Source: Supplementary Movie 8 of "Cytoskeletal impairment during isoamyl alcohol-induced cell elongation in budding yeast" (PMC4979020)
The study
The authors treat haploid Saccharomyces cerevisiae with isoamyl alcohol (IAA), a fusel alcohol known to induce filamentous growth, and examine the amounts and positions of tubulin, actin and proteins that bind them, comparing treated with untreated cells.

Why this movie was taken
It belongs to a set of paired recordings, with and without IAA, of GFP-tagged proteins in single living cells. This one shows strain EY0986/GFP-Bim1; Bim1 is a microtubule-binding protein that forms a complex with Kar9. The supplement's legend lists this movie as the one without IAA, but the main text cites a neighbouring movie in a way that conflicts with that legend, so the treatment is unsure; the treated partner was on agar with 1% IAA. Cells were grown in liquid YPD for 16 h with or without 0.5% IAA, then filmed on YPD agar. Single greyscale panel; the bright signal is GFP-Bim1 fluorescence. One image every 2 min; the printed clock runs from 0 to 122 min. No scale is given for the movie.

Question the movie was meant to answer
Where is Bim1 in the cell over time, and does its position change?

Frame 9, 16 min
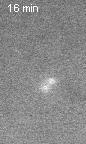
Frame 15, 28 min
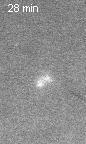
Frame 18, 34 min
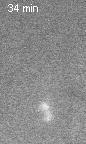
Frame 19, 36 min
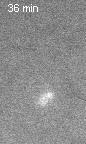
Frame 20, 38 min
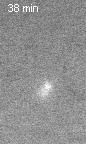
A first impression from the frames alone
The cell keeps a short two-ended Bim1 bar for over 100 minutes with no anaphase elongation. Seen: two joined Bim1 foci resolve at 16 min. The structure remains one short bar, or a compact or hazy patch, to 122 min, and slight extra spacing at 108-110 min does not grow. Established: haploid yeast in rich medium usually hold a short pre-anaphase spindle for some tens of minutes. Inference: if this is a spindle, the cell may be delayed by a checkpoint, light stress, the GFP tag or isoamyl alcohol. The companion GFP-Bim1 movie shows a bar elongating, so the marker can report anaphase. Which of the pair is treated is unsure, so the delay cannot be assigned to IAA. A non-dividing cell with a microtubule bundle, or a dying cell, is also possible.

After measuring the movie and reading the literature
Yeast Bim1 bar stays short, one cell
In one yeast cell, which the paper's own figure labels as treated with isoamyl alcohol, two Bim1 spots stayed about three-quarters of a micrometre apart for at least 106 minutes, which fits the mitotic delay the paper already reports but does not by itself prove a delay.

What cannot be tested comes first: no pole, DNA or securin marker exists, the cell outline is not measurable, and only one treated Bim1 cell was supplied. So that the bar is a bipolar spindle, that it is delayed, and why, are inferences.

The observation itself holds in that one cell. From 16 to 122 min, 53 of 54 frames resolve two foci, with medians of 8.7, 8.9, 9.1 and 8.4 px and no trend. The increase at 108-110 min is gone by 112 min. Individual frames range more widely, with a compact phase at 88-94 min that could be tilt or brief shortening. Synthetic pairs from 4 to 24 px are recovered. By the Figure 6B bar the foci are about 0.75 um apart. White and hazy frames are technical, so the bar may be older than 16 min.

The reader thought the treatment could not be assigned. Figure 6B prints this recording under +IAA, with its blank 12 min frame, and the companion as -IAA. Figure 4A conflicts with the legend in the same way. The legend is probably reversed for these pairs.

The untreated Bim1 cell elongates through its neck at 50-54 min, so the marker and filming allow anaphase. But its bar existed at the first frame, so the contrast is at least 106 against at least 48 min, one cell each, and an ordinary wait is not excluded. Untreated Tub1 also elongates.

Treated Tub1 counts partly against a general rule. Its bar reaches 15-24 px, perhaps 2.4-3.8 um, is curved at 156 min and later compact, and that strain carries nud1-44. Fixed short length is therefore seen in 1 of 2 treated spindle movies, and the steady spacing is claimed for this cell only.

The most likely account is a pre-anaphase spindle in a cell under the G2/M delay the authors report from DNA content. The bar's wide turning resembles their prolonged oscillation, though cell or stage motion cannot be removed. The foci may be poles or plus-end clusters; Bim1's role with the Dam1 complex makes the second plausible.

The nearest paper is the source, which prints this cell to 76 min. Only the spacing measurement and the last 46 min are new. The finding is real but ordinary, and its chief use is resolving the treatment label.

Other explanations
(1) Ordinary pre-anaphase wait, about 18%. For: untreated bar lasted at least 48 min; n = 1 each; both censored. Against: 106 min or more without change, and the source's population G2/M data. (2) Delay mainly from light or the GFP tag, about 12%. For: repeated imaging, weak signal, tagged Bim1 as in every Bim1 movie. Against: the untreated cell of the same strain and interval divided and was followed to 214 min. Light doses are not given in what I read. Untested. (3) Dying or stably arrested cell, or a non-spindle bundle, about 10%. For: no outline, bud or growth measurable. Against: two-focus form with steady spacing that keeps moving. Untested. (4) Elongation hidden by tilt or focus, about 5%. For: compact and hazy frames exist. Against: 53 of 54 frames resolve two foci, at many in-plane angles; the fit would recover 18-24 px.

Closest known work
PMC4979020 (source, opened) is the nearest: same cell printed to 76 min and same G2/M delay claimed. Left as new: only the spacing and the last 46 min of one cell. PMC5895576 (passages opened): loss of Snf1 delays metaphase-anaphase through spindle misalignment, with Kar9; similar delay, different cause. PMC8441410 (passages opened): Bim1 helps recruit the Dam1 complex to metaphase kinetochores and loss of the contact delays mitosis; makes two plus-end clusters plausible but does not show this. PMC6361202 (passages opened): GFP-Bim1 at microtubule ends, and a tubulin mutant with G2/M delay and misoriented spindles; different cause. PMC2714844 and PMC7876276: search abstracts only, on filamentous/Swe1 signalling and polarity-linked G2/M delay. Older fusel-alcohol papers not found in the open set.

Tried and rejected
Finding the cell outline by averaging and spot registration: only vague pale shapes, bud and axis not measurable. Brightness over time: peaks clipped and focus varies. Spacing at 108-110 min as onset of elongation: reverts at 112 min. Treated Tub1 as a clean repeat: rejected on re-reading a check, its bar lengthens to as much as 24 px and shortens again; my first draft said it did not elongate, which was too strong. Tub1 as wild-type control: nud1-44. Automated companion lengths after 50 min: unreliable because of cell-edge contrast, judged by eye. Not run: duration distributions, pole identity, light dose.

